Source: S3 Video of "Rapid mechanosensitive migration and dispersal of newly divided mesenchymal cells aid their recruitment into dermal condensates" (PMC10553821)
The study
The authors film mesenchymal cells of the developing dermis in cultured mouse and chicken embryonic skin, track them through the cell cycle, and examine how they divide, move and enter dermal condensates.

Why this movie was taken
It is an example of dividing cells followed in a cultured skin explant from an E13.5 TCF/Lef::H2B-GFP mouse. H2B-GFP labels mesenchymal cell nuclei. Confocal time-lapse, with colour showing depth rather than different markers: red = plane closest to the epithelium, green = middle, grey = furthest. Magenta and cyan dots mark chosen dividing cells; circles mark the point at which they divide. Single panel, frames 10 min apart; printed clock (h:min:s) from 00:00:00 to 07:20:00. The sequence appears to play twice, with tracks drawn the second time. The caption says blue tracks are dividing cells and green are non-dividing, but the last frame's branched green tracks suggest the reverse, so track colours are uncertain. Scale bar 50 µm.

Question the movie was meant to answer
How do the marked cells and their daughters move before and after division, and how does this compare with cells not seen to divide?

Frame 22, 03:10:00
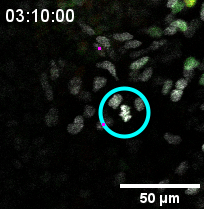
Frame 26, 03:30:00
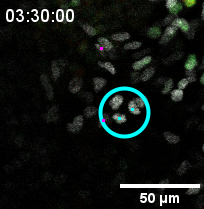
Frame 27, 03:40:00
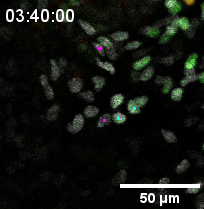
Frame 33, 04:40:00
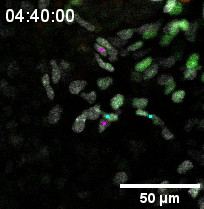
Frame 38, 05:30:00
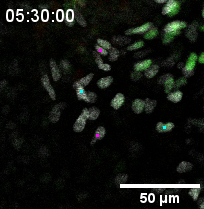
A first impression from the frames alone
A newborn daughter and a deep neighbour seem to pass head-on and trade places, which also exposes a possible track swap. Seen: at 04:30-04:40 the daughter's nucleus is a bright body with a thin thread leading forward, while the tail of a separate deep nucleus faces it. By 05:30 a bright nucleus sits close to where the deep one had been, and a new dim nucleus lies near the daughter's starting area, where one neighbour was resolved at 05:00 and two at 05:30. Inference: the cells slide past each other, perhaps through one gap at slightly different depths, which would be unlike mutual repulsion. The alternative is an identity swap, in which the daughter came back and the deep cell stayed; that would remove much of this daughter's dispersal. The brightness match (bright traveller, dim counter-mover) favours the published track.

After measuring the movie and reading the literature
Newborn skin cell and neighbour trade places
In one event in cultured embryonic mouse skin, the nucleus of a newly divided cell moved past a dimmer nucleus coming the other way, and brightness and depth colour indicate that the two really changed places rather than being mixed up in tracking.

This rests on one event: one of two daughters of one division, with no similar exchange in five other movies sampled by eye. Contact, a shared gap and cause could not be tested, because only nuclei in flattened, 10-minute frames are available.

After the second marked division, one daughter rests beside an older neighbour for about an hour. At 04:30 its nucleus pushes out a thin thread, and over 40 minutes it flows about 21 µm down and right, then stops. In its way lies a dimmer, deeper nucleus that came into view at about 02:10 and moved only 3 µm in about 100 minutes, though it had already drawn out a tip toward the daughter. The two overlap at 04:50-05:00. The bright body stays; the dim one strings out, runs back about 19 µm in 30 minutes, and rounds up beside the daughter's former neighbour.

Were the two confused? Deep-channel histone signal was 9.0k in the daughter and 5.3-6.1k in the deep nucleus before contact; afterwards the far nucleus holds 9.6-11.2k and the newcomer about 5k, falling to about 4k. The sum stays within 13.5-15.5k and a control nucleus within about 10%. The sister (11.3-12.6k) resembles the bright traveller. The green-to-grey ratio, a depth cue, keeps its order (0.66 against 0.26, then 0.38 against 0.14). A swap would need both cues to change owners. Drift and repeated frames are excluded. Against this reading, the newcomer's own box fades to 3.3-3.8k, and the daughter was cleanly separable beforehand in only one frame. The published track is very probably right.

The projected threads agree within 2 µm over about 4 µm, then diverge by 4-5 µm: a partly shared corridor is plausible, not shown. The ratios suggest different depths. That the daughter triggered the neighbour is untested; the neighbour was polarised earlier and could itself be a recent daughter. My attempt at a base rate failed its control.

One-way passage also occurs: the sister crosses several nuclei without carrying them off, and S1 daughters cross others.

The parts of the paper I read, with Fig 1 and S1 Fig, describe leaps, dispersal and gap filling but not pairs passing. Walk-past is a known, rare result of head-on neural crest collisions on lines. What is left as new is one probable example in embryonic dermis involving a just-born cell. A fast z-stack with a membrane label would settle contact and the shared gap.

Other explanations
Rivals to real passage:
1. Identity swap (daughter recoiled, deep cell stayed): about 4%. It needs grey signal to go from about 5.5k to 10k in one nucleus and from 9k to about 5k in the other, while a control varies about +/-10%, plus a swap of colour ratios. The dim thread is seen leaving while the bright body stays. For it: 10-min gaps and overlap at f34-35.
2. The newcomer is a fragment or trailing lobe of the daughter: about 2%. The deep nucleus was a separate object from f16-17 and would have to vanish.
3. Drift, splice or repeated frames: excluded.
Rivals about meaning, given real passage:
4. Crossing only in projection, without contact: about 45%. Colour favours some vertical offset; depth is unknown.
5. Coincidence, the two bursts being independent: about 50%. The deep nucleus pointed that way from f28, before the daughter's burst, and may itself be recently divided: it came into view only at about 02:10.

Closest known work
Nearest opened: PMC3773336 (passages): colliding neural crest cells on 1D lines reverse, stick or walk past each other. Same: head-on walk-past as an outcome. Different: patterned lines in vitro, neural crest, not linked to division. PMC5161303 (passages): model; cites walk-past as 1.6% of those collisions and says it needs tuned adhesion and repolarisation. PMC10553821 (source, opened): same movie, reports the daughter's dispersal only. Left as new: one probable example in embryonic dermis, involving a just-born cell and a counter-moving neighbour.
Abstract openings only: PMC6107334 (dermal condensate forms by migration), PMC6113774 (postnatal dermal fibroblasts, no active migration in homeostasis); PMC7695707 (mouse mesoderm cells move in the same direction as neighbours).

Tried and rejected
Watershed split or merged touching nuclei, so fixed boxes with background subtraction were used. Automatic linking of 871 30-min intervals (median 1.25 µm, 99.9th percentile 8.1 µm) missed both known bursts because of its 9 px link cap; it fails its positive control and is not used as a base rate. Colour ratio was used only as a ranking within a frame, because green brightens and fades globally at f29-42. S2, S8, S9 and S5 were viewed without a usable case.

